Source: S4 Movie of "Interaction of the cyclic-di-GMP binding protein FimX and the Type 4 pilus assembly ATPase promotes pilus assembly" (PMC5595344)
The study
The authors use genetics, biochemistry and microscopy to study FimX, a c-di-GMP binding protein needed for type IV pilus assembly in Pseudomonas aeruginosa. These pili extend and retract to pull the bacteria along surfaces (twitching motility).

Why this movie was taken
It is part of the basic description of where FimX is in living bacteria on a surface. The cells are strain PA103 lacking its own fimX gene and carrying a plasmid that makes FimX fused to the red fluorescent protein tdimer2. Red therefore reports FimX; there is no separate marker for the cell outline or the pili. Bacteria were spotted between a 1% gellan pad and a glass-bottomed dish and imaged by spinning disc confocal fluorescence with a 60x objective. Single panel, 49 frames, about 20 s apart; the printed clock (h:min:s) runs from 0 to 16 min 4 s. No scale bar is visible in the first and last frames. It is not known whether the cell followed in the matching figure is marked in the movie.

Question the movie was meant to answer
Where in individual bacteria is the FimX signal over time, and does its distribution have any relation to the cell's movement?

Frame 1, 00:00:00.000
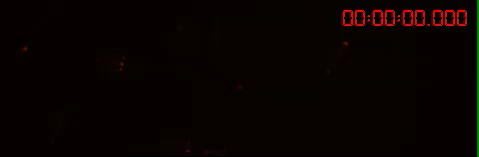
Pseudomonas aeruginosa is a rod that crawls by twitching: type IV pili assembled at a cell pole extend, grip the surface and retract, hauling the body toward the attachment point. In other work, the ATPase PilB drives extension and PilT powers retraction, the machines sit at the poles, and cells can reverse by changing which pole pulls. FimX binds c-di-GMP through a degenerate EAL domain and is needed for pilus assembly, probably by promoting PilB's work. Here the only FimX is the plasmid-made tdimer2 fusion, so the signal shows where FimX gathers but not whether pili are present or active. The movie asks whether FimX favours one pole, and whether that choice follows the direction of travel.

At time zero, FimX is concentrated in small foci in a few scattered bacteria, with little signal elsewhere. In the clearest cell, near the clock, a bright focus marks one end of a faint elongated body and a much weaker spot lies toward the other, suggesting an unequal split between poles. Elsewhere, closely grouped foci could be several sites in one cell or poles of neighbours; without an outline marker I cannot tell. A single frame gives no movement, so leading and lagging poles are still undefined.

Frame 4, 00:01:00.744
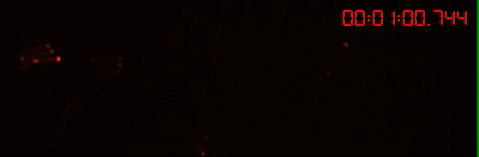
A small group of bacteria at the far left is now crawling, and its FimX is concentrated at the front. Between about 40 s and 1 min the brightest cell advances roughly one body length, with a strong FimX focus at its leading pole and a weaker one at the trailing pole. Two neighbouring foci advance alongside it, as if a few cells travel together. That pace suits twitching, so pili at the FimX-rich pole are probably doing the pulling, although neighbours could be dragging or pushing this cell. The group's foci shift and brighten earlier too, but I cannot match them cell by cell, and cells settling into the confocal plane could explain the brightening as well as FimX gathering.

The cell near the clock stays put with its stronger focus at the same pole, so unequal FimX alone does not produce travel. Its weaker pole is now clearer, but the change is too slight to call redistribution.

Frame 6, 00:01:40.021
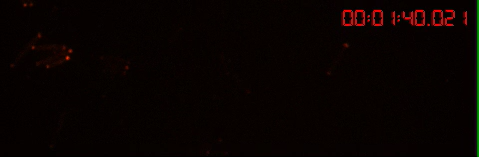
The left-hand group keeps twitching the same way, with FimX still concentrated at the front of its leading cells, so the polar bias lasts through continued travel. The pace is uneven. Up to 1:20 the brightest cell's leading pole barely moves while its rear swings sideways, then by 1:40 the whole cell advances about a third of a body length. One or two adjacent leading foci move ahead with it and one now sits level or slightly in front. Pili on several leading poles probably share the pull, with stalls between retractions, though side-by-side contact could also carry or turn cells.

Front bias is not universal here. A rod within the group, about 1.4 times the brightest cell's length, goes along with FimX at both ends, slightly more at the rear by 1:40. Behind it, a separate rod nearly twice the brightest cell's length lies at an angle, also with a focus at each end; I cannot trace its origin. The fainter group just ahead creeps in the same direction, with its stronger foci also in front.

The cell near the clock remains still and unequal, showing that the asymmetry can persist without movement.

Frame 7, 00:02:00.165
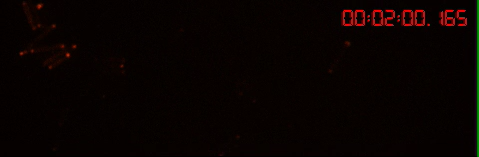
The brightest twitching cell has stalled, yet its stronger FimX focus stays at the pole that had been leading: relative to the still cell near the clock, that pole barely advances. FimX therefore doesn't disperse when travel pauses, at least over 20 s. Pili may be between productive retractions, or opposing pulls and contacts may be holding the group.

The angled rod behind probably crawls forward lengthwise, a little under half a body length. If I have matched its ends correctly, its rear focus is now as strong as or stronger than the front one, so a FimX-rich front is not universal. Crossing neighbours leave that match uncertain.

Two more rods move in from the upper edge. Their leading ends are probably the two foci seen there before, about half a body length or more further in, while a brighter focus lies behind; it could be a trailing pole or another cell's end. The fainter group ahead doesn't continue forward and may have slipped back slightly.

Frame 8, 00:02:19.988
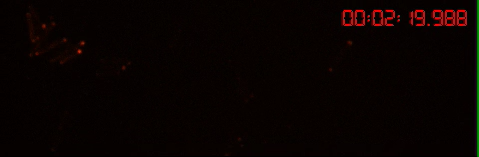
The brightest twitching cell pulls forward again after its stall, and the same FimX-rich pole leads. Both its poles advance by about half a body length, while the cell near the clock hardly shifts, so the whole rod travels rather than FimX sliding along it. The lead focus stays strong while the rear one looks weaker. Renewed retraction of pili at that pole would explain the restart without any change of pole, and the neighbour's leading focus moves ahead with it. The rear dimming could mean less FimX there, but a small focus change is equally likely.

The bipolar rod within the group swings toward the upper edge and advances about a fifth of its length, its two poles nearly equal. Behind it, the long angled rod swings its rear while its front hardly moves; both its ends carry similar, weaker foci, so its suggested rear bias does not clearly persist. From the upper edge, one rod moves in about two-fifths of a body length; the bright focus beside it may have moved in nearly a body length, which would make it a leading pole rather than a trailing one, if matched correctly.

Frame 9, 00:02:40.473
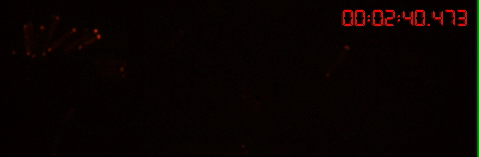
The leading twitchers advance as fast as they did in the first minute, with FimX-rich poles still in front. The brightest cell moves both ends by about a full body length and veers toward the upper edge. The neighbouring lead focus advances somewhat less, so the two are now close together and more similar in brightness. Pili from both poles are probably pulling, and the veer could reflect a new attachment point or the neighbour's tug. The bipolar rod of the group follows by nearly half its own length with FimX at both ends, so bipolar FimX seems compatible with forward travel, whether that rod pulls itself or is carried by its neighbours. The long angled rod behind it has swung further round.

A rod entering from the upper edge advances about half its length, also carrying nearly equal foci at both poles. Foci beside it are too crowded to match, so the possible leading pole there stays unsettled.

The fainter group ahead barely moves, so its earlier apparent slip was probably not a reversal. The cell near the clock keeps its unequal poles.

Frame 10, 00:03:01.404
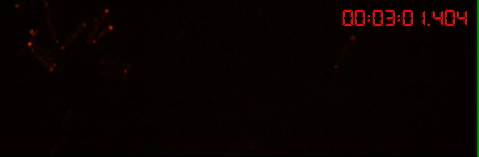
The packed group of twitchers is loosening as its rods move apart, while the front cells keep crawling with FimX-rich poles ahead. The brightest cell moves both ends forward by roughly two-thirds of a body length. Its neighbour's leading focus goes further toward the upper edge, so the two lead poles separate; their pili are probably pulling on different attachment points. The bipolar rod follows by about two-fifths of its length, still with nearly equal FimX at both ends.

Behind them, the pair of rods from the upper edge has swung round and travelled inward by about a length. In the better-resolved one the leading focus is about twice as strong as its own rear focus. Two brighter foci lie just behind the pair; they may belong to other cells, so they do not show rear-biased travel.

The cell near the clock shifts about a third of its length along its axis, stronger pole first, while the fainter group and a dim rod below the twitchers do not share that shift. Calling this cell still is therefore doubtful: it may be twitching slowly. Its poles look more equal, but dimming could reflect focus.

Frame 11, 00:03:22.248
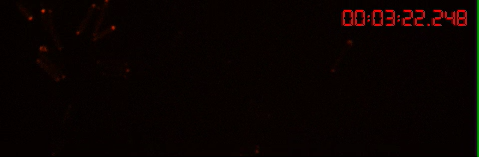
The twitching group keeps dispersing, and its cells are not in step. The front cell with the strongest lead focus has nearly stopped, yet FimX stays at that leading pole, as in its earlier stall. The bipolar rod behind swings toward the upper edge and advances about two-thirds of a body length, with FimX still equal at both ends; the two probably pull on separate attachment points, or the neighbour lying parallel to the bipolar rod carries it. That neighbour's lead focus also continues toward the upper edge.

Behind them, the pair of inward-moving rods travels another third to half a length. The better-resolved rod now has similar foci at its two ends. A bright, double focus sits at the rear of the other rod, but it could be a pole of that rod or of cells touching it, so rear-biased FimX cannot be claimed. A rod entering from the upper edge advances with a bright focus in front.

The cell near the clock shifts about one-sixth of its length along its axis, its slightly brighter focus now trailing. That could be a small reversal, but it is too slight to be sure. A new focus at the lower edge may be an arriving cell.

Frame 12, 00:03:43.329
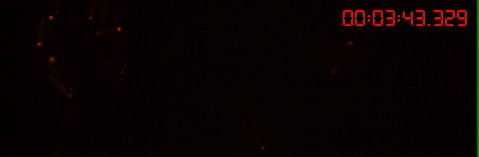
The twitchers keep spreading apart, and FimX does not mark the front in every cell. The front cell restarts after its pause: its strong lead focus advances about a quarter of a body length while its rear swings round behind it, so the same FimX-rich pole probably pulls again. The bipolar rod beside it continues toward the upper edge by roughly two-thirds of a length, taking its leading end out of view, in step with the rod parallel to it.

Behind them, the inward-moving pair travels on, its foremost rod by about three-quarters of a length. That rod's leading focus is about twice as strong as its own rear one. The bright focus trailing the pair lies at the rear of the second rod; it could be that rod's pole or a neighbour's, so it is weak evidence for rear-biased travel. Nearby, the rod entering from the upper edge advances about a body length with strong FimX at its front and little at its rear; a second bright focus close behind seems to belong to an adjacent rod.

The fainter group's stronger focus slips back about one-fifth of a length, possibly a reversal or a loss of grip. The cell near the clock barely moves.

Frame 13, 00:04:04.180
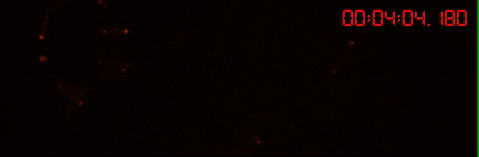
The front twitching cell keeps crawling without changing which pole leads. Both ends advance about a third of a body length and FimX stays nearly three times stronger in front, so repeated retraction of pili at that pole still fits best. The bipolar rod has carried its rear focus to the upper edge, following its lead end out of view.

The pair of inward-moving rods travels another half length, with its clearest FimX at the forward end. The bright focus that lay behind the pair is now more than two body lengths from that front, with a gap between it and the second rod's rear end, so it belongs to another cell. The rod that had come in from the upper edge backs up by about a third of a length while its strong FimX stays at the former front, a small back-step without a visible switch of pole.

The cell at the lower edge creeps inward by roughly a quarter length, with a second focus close beside its first, perhaps a neighbour's pole. The fainter group and the cell near the clock barely move, so the backward slip of the one and the small shift of the other do not continue.

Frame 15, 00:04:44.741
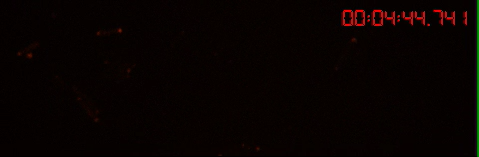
The front twitching cell has reversed. It first carries on about a third of a body length, then by 4:44 both poles have backed up by about 0.6 of a length, so the former rear now leads. Other bacteria don't share that shift, so it isn't drift. FimX still favours the former front, but less: that focus falls from about three times to about twice the strength of the other. Part of the dimming could be focus or bleaching, although the rear focus does not fade with it. A small shift of FimX toward the pole that now leads would fit, but it is no switch, and neighbours could also have pulled the cell back.

At the far left, a rod turns and travels outward by more than a length with FimX at its leading pole, dimming by 4:44. The inward-moving pair advances about a length, its clearest FimX still in front.

The cell near the clock slides about a third of a length along its axis and largely returns, suggesting weak back-and-forth twitching while its upper pole stays brighter. The bipolar rod has probably left view.

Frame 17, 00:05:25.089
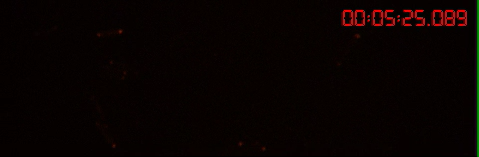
The front twitching cell is now shuttling rather than committing to its reversal. It goes forward again by about a third of a body length by 5:05, then slips back almost exactly as far by 5:25, and both poles move together each time. Pili at opposite poles may be taking turns, or a pilus under tension may pull and let go. FimX stays roughly two to two and a half times stronger at the original lead pole in both directions, so a change of direction doesn't need FimX to switch poles visibly. The bias is nevertheless weaker than during most of the cell's earlier sustained travel, which would suit two poles that both make some pili.

The inward-moving pair keeps going the same way, about half and then two-thirds of a length, with its clearest FimX still in front, a steady link between front-biased FimX and sustained travel. The bright cells at the far left disappear, having left view or focus. The cell near the clock creeps about one-sixth of a length, stronger pole first. FimX foci at the lower edge move inward, but I cannot assign them to one rod or two.

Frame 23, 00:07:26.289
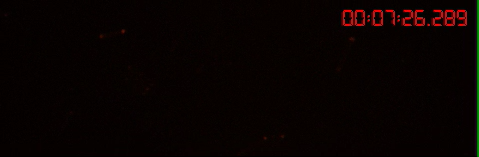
The front twitching cell goes on shuttling, then stalls, while its FimX becomes more even. Its two ends advance together about a third of a body length by 6:05, slip back most of that by 6:26, then scarcely move. The original lead pole stays brighter, but only about one and a half times from 6:26 to 7:26, against about three times during its earlier travel. The lead focus has faded more than the rear, which uniform bleaching would not produce, so FimX may be shared more equally; tilt could contribute. Opposed polar pulls, or a tensed pilus losing grip, would both fit. The cell near the clock slides along its axis and back by about one-sixth of a length, out of step with the front cell, so this isn't drift.

The inward-moving pair reaches the lower edge by 5:45 and leaves view. In the fainter group, if matched correctly, the stronger focus advances about a body length with one small setback, leading a dim body.

The lower-edge foci travel about a length, but their spacing shrinks to roughly half and widens again. Rigid rods can't do that, so they are probably poles of different bacteria, unless one tilted. A far-left rod's single bright pole comes and goes, too intermittently to distinguish relocalisation from focus.

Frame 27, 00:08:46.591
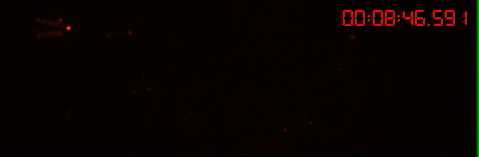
A new group of bacteria twitches in from the upper-left edge, again with FimX concentrated in front. The brightest lead focus is in view by 7:46 and advances nearly a body length in the next minute: about a third, a slower step, then almost half. The faint cytoplasmic signal behind it shows no comparable rear focus, so bias and travel line up clearly here. Pili at that pole are probably pulling. Rods alongside have weaker or unclear front foci; they may pull too, or be carried by contact.

The front twitching cell creeps forward about a quarter length, and its rear FimX fades more than its lead FimX. Loss from the rear pole or tilt out of focus could explain this.

The lower-edge foci separate to roughly twice their spacing, then the rear one jumps closer, strengthening the case for different bacteria. In the fainter group, the stronger focus probably advances about half a length and returns. The cell near the clock slides back and forth, its lower FimX focus now more distinct.

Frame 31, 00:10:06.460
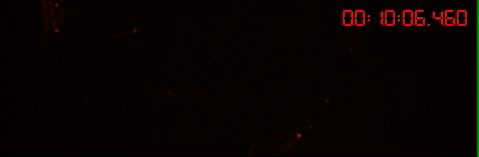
The bacteria at the upper left change course sharply, with the brightest FimX focus in front for most of the manoeuvre. Their brightest pole advances about half a body length by 9:06 and slips back as far by 9:26. The rods then swing toward the upper edge, FimX-rich poles first, probably as pili grip new attachment points. By 10:06 they are partly out of view; the dimmer focus at their inward end could be a trailing pole or a reversing cell.

The front twitching cell still shuttles by about one-fifth of a length, but its FimX has become one-sided again. By 9:06 its rear focus has fallen to about half while the original lead focus brightens, and the bias stays at four-fold or more to 10:06. Since one pole gained as the other lost, redistribution fits better than bleaching, though tilt could add to it.

A new rod enters from the lower edge with strong FimX ahead of its faint body and advances nearly a body length in 20 s. The foci ahead of it move independently, so several bacteria are crawling there. The fainter group's focus advances about two-thirds of a length. Only one focus remains in the cell near the clock, so it either slid backward or moved forward with one pole hidden by the digits.

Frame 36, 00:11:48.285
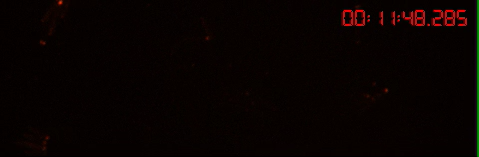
The front twitching cell stops shuttling and sets off on a sustained FimX-first run. After 10:06 it advances about 0.7, 1.3 and 0.9 of a body length in successive 20 s steps, then slows to about a quarter, covering more than three lengths in its original direction. FimX is now almost entirely at its lead pole, with a faint or undetected rear focus. In this cell the one-sided state came back before the run, so recruitment to one pole may favour persistent pulling, though the order is seen once.

The rod from the lower edge also crawls with FimX at its front, but slows as it reaches the bacteria ahead: about one length, three-quarters, then about one-third per 20 s. FimX stays concentrated through the slowdown, so speed doesn't simply track the focus; contact or opposing pili probably adds resistance. The fainter group's focus advances more than two lengths. The cell near the clock instead slides along its axis and back, so none of this is drift. Its second pole reappears, so it was probably hidden.

At the upper left, foci move inward by about a length, favouring reversal over a trailing pole. By 10:46 one rod there seems to have FimX at both ends; afterwards crowding obscures which pole leads. Bacteria newly in view at the lower left carry FimX at their inward ends, but their direction isn't yet established.

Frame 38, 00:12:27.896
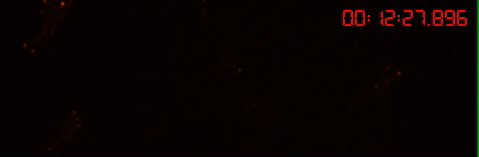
The bacteria at the lower left are now clearly crawling with FimX in front, settling the direction I left open. Three side-by-side leading foci advance inward about half a body length by 12:08, then about as far again while veering toward the upper edge, with their faint bodies swinging behind them. Pili at those poles probably pull together and then grip in a new direction, though contact could carry some of the cells.

The front twitching cell, now in the upper middle, picks up speed again to about a body length per step. It turns toward the lower edge behind its FimX-rich pole just as another rod with little polar signal crosses its path and leaves by the upper edge, so the turn may reflect a new grip or the contact. The lower-edge rod instead shifts mostly sideways by about a quarter length, then advances nearly half a length with its lead focus intact, so turning or slowing doesn't disperse FimX.

At the upper left, the inward foci separate while the brightest one barely moves, probably as different bacteria diverge. The cell near the clock fades, so its poles can't be compared.

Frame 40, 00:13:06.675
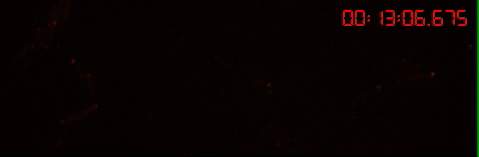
The bacteria at the lower left stop moving as a group, and FimX stays at the poles as their paths part. By 12:47 all three lead foci advance together by about a third to just over half a body length. By 13:06 two rods race toward the upper edge by roughly a full length, each with FimX ahead of a faint trailing body. The third barely moves forward, its rear swings slightly, and weaker FimX marks both ends. Pili on the faster cells have probably gripped separate attachment points. The third may lack a productive pull or have one opposed at its other pole, though its lead focus may also have left the focal plane.

The lower-edge rod, now below the clock, advances about 0.6 and then a third of a length, FimX still in front. A focus behind it looks like its rear pole at 12:47, but then slips back as the rod advances, so it probably belongs to another bacterium. The front twitching cell, now past the middle of the field, keeps running FimX-first by about 0.9 and 0.6 of a length.

At the upper left, the brightest focus moves inward and dims, but crowding hides which pole leads.

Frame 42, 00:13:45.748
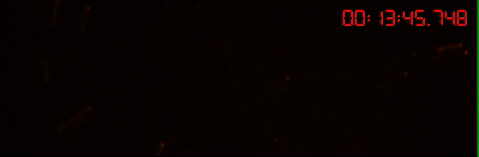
Two bacteria now pass side by side in opposite directions, each crawling FimX-first, so flow or drift of the pad cannot explain their travel. Each probably pulls with pili at its FimX-rich pole. The lower-edge rod, now near the far right, advances about 0.4 of a length and then 0.8, lead focus intact. The other enters from the right edge with bright FimX ahead of its body, moving in by about 0.8 and then two-thirds of a length. By 13:45 both its ends carry FimX about equally and its lead focus looks weaker. FimX may be spreading to both poles, but tilt or its rear having just come into view could also explain this.

At the left, one fast rod continues FimX-first toward the upper edge; crowding obscures the other matches. The third rod slips back about a quarter length and then stalls, its clearer FimX still at the former front, so backward movement need not bring a visible pole switch. The front twitching cell, now in mid-field, advances steadily by about half a length per step, focus first, and another rod appears at the lower edge, focus inward.

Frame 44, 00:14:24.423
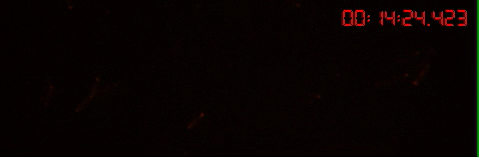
The rod that entered from the right edge keeps twitching inward, turning toward the lower edge as it covers about a length in each 20 s. Its FimX is weak and equal at both ends at 14:05, but by 14:24 it is clearly stronger in front. The equal state therefore lasted no more than about 40 s while the rod kept going; tilt or focus could account for that, as could brief redistribution. Pili at this pole probably still pull.

The new lower-edge rod is faster, about 1.5 and then 1.4 lengths, with FimX at both poles but more in front. A rear pool thus doesn't prevent rapid travel. The front twitching cell also continues focus-first, by about 0.9 and 0.7 of a length.

At the lower left, the cell I called the third rod is about 1.7 times the front cell's length, as it has been since 12:08, and now bends with a focus near the bend, while a fainter rod lies alongside. It may be two rods end to end, or a dividing cell, so its earlier slip may have been shared by two bacteria. It moves forward again, slowly and then by about half its length, as it swings toward the upper edge.

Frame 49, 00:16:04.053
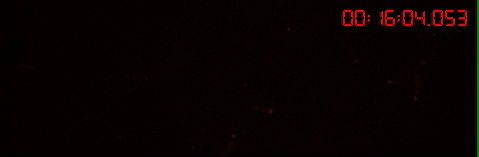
The rod that entered from the right edge backs up without a visible FimX switch. It advances about a length, stalls for 40 s, pulls forward another three-quarters, then by 16:04 slips back almost a length with its clear focus, about twice the other, still at the former front. Pulling from the opposite pole or release of a tensed pilus could explain this; neighbouring rods move differently, so drift cannot.

The lower-edge rod travels about two lengths and swings sharply by 15:04, so which pole then leads is uncertain; its ends carry similar FimX. Afterwards it slows to about a third of a length per step, and its leading focus brightens as the rear fades, from near-equal to several-fold. Opposite changes at two poles suggest redistribution, or tilt, and here the bias grows while speed falls. The front twitching cell slows likewise, then leaps over a length, focus first.

At the lower left, a rod about half the long rod's length speeds away FimX-first, so the long "third rod" was probably two bacteria, end to end or newly divided.

Overall, FimX is mostly polar and often enriched in front. In the best-followed cell a strong bias goes with sustained travel and a weak one with shuttling, but bias neither guarantees travel nor reliably switches with direction.

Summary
P. aeruginosa twitches by extending type IV pili from its poles and retracting them; FimX, which binds c-di-GMP, is needed for normal pilus assembly. Here FimX-tdimer2 stayed mostly in polar foci, over faint cell bodies. From 0:40 to 4:04 a left-hand group crawled and dispersed, its front cells carrying most FimX ahead, while a longer bipolar rod went with them. The brightest front cell stalled at 2:00 and 3:22 with its lead focus intact, backed up by 4:44, then shuttled and stalled to about 10:00. Its lead pole held about three times the rear's FimX during travel, about one and a half times by 6:26–8:06, and more than four times from 9:06. After 10:06 it ran FimX-first across the field until the end. From 7:46 other bacteria arrived FimX-first: at the upper left, from the lower edge (by 10:06) and at the lower left (12:08). At 13:45 two rods passed in opposite directions, each FimX-first, excluding drift. By 16:04 one had backed up with its clear focus still at the former front. Pili probably supplied the pull, but they were not visible, and contact could have moved some cells.

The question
The movie answers partly. Location is clear: FimX sits mainly at poles, at one or both, often unequally. Its relation to movement is a tendency: sustained travellers usually carry the brighter focus in front (1:00–4:04, 10:06–13:45), and in the best-followed cell the bias weakened while it shuttled and returned before it ran. Exceptions matter. Cells stall with the bias intact (2:00, 3:22), travel with FimX at both ends (1:40–3:43, 14:24), and back up without a switch (4:04, 4:44, 5:25, 16:04). No lasting reversal with an exchange of poles could be followed, so whether FimX changes poles then is unresolved: 20 s sampling, focus changes, crowding and the missing outline marker could hide it. The movie cannot show that FimX causes movement.

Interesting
First, one cell's FimX asymmetry fell and rose with its persistence. In other work the Chp response regulator PilG recruits FimX and PilB to one pole and favours forward travel, while PilH permits reversals (PMC10519157), so partial sharing between poles may let both pull. The change in ratio is fairly certain, and bleaching alone does not explain it; it is one cell, and tilt could contribute. Following many cells with labelled pili, every second or faster, would test it and would also separate recoil of a released pilus from true reversal.

Second, some rods travel with FimX at both poles. The rear pool might be inactive or ready for reversal, or the rod may be carried: the authors' caption to a companion copy of this same recording describes a bipolar cell that appears to be dragged, although I cannot say which. The early bipolar rod did move parallel to a front-biased neighbour. Labelling PilB and pili alongside FimX, with an outline marker, would show whether both poles assemble pili.

Third, the lead focus survives stalls and slowing (2:00, 3:22, 11:48), so polar FimX may not need productive pulling. Persistence is fairly certain over 20–60 s; its independence from retraction is a guess. Tracking FimX in a pilT mutant, which cannot retract normally, and bleaching the focus to measure exchange would test it. Plasmid expression and tdimer2 could stabilise foci, so native-level monomeric fusions are needed.

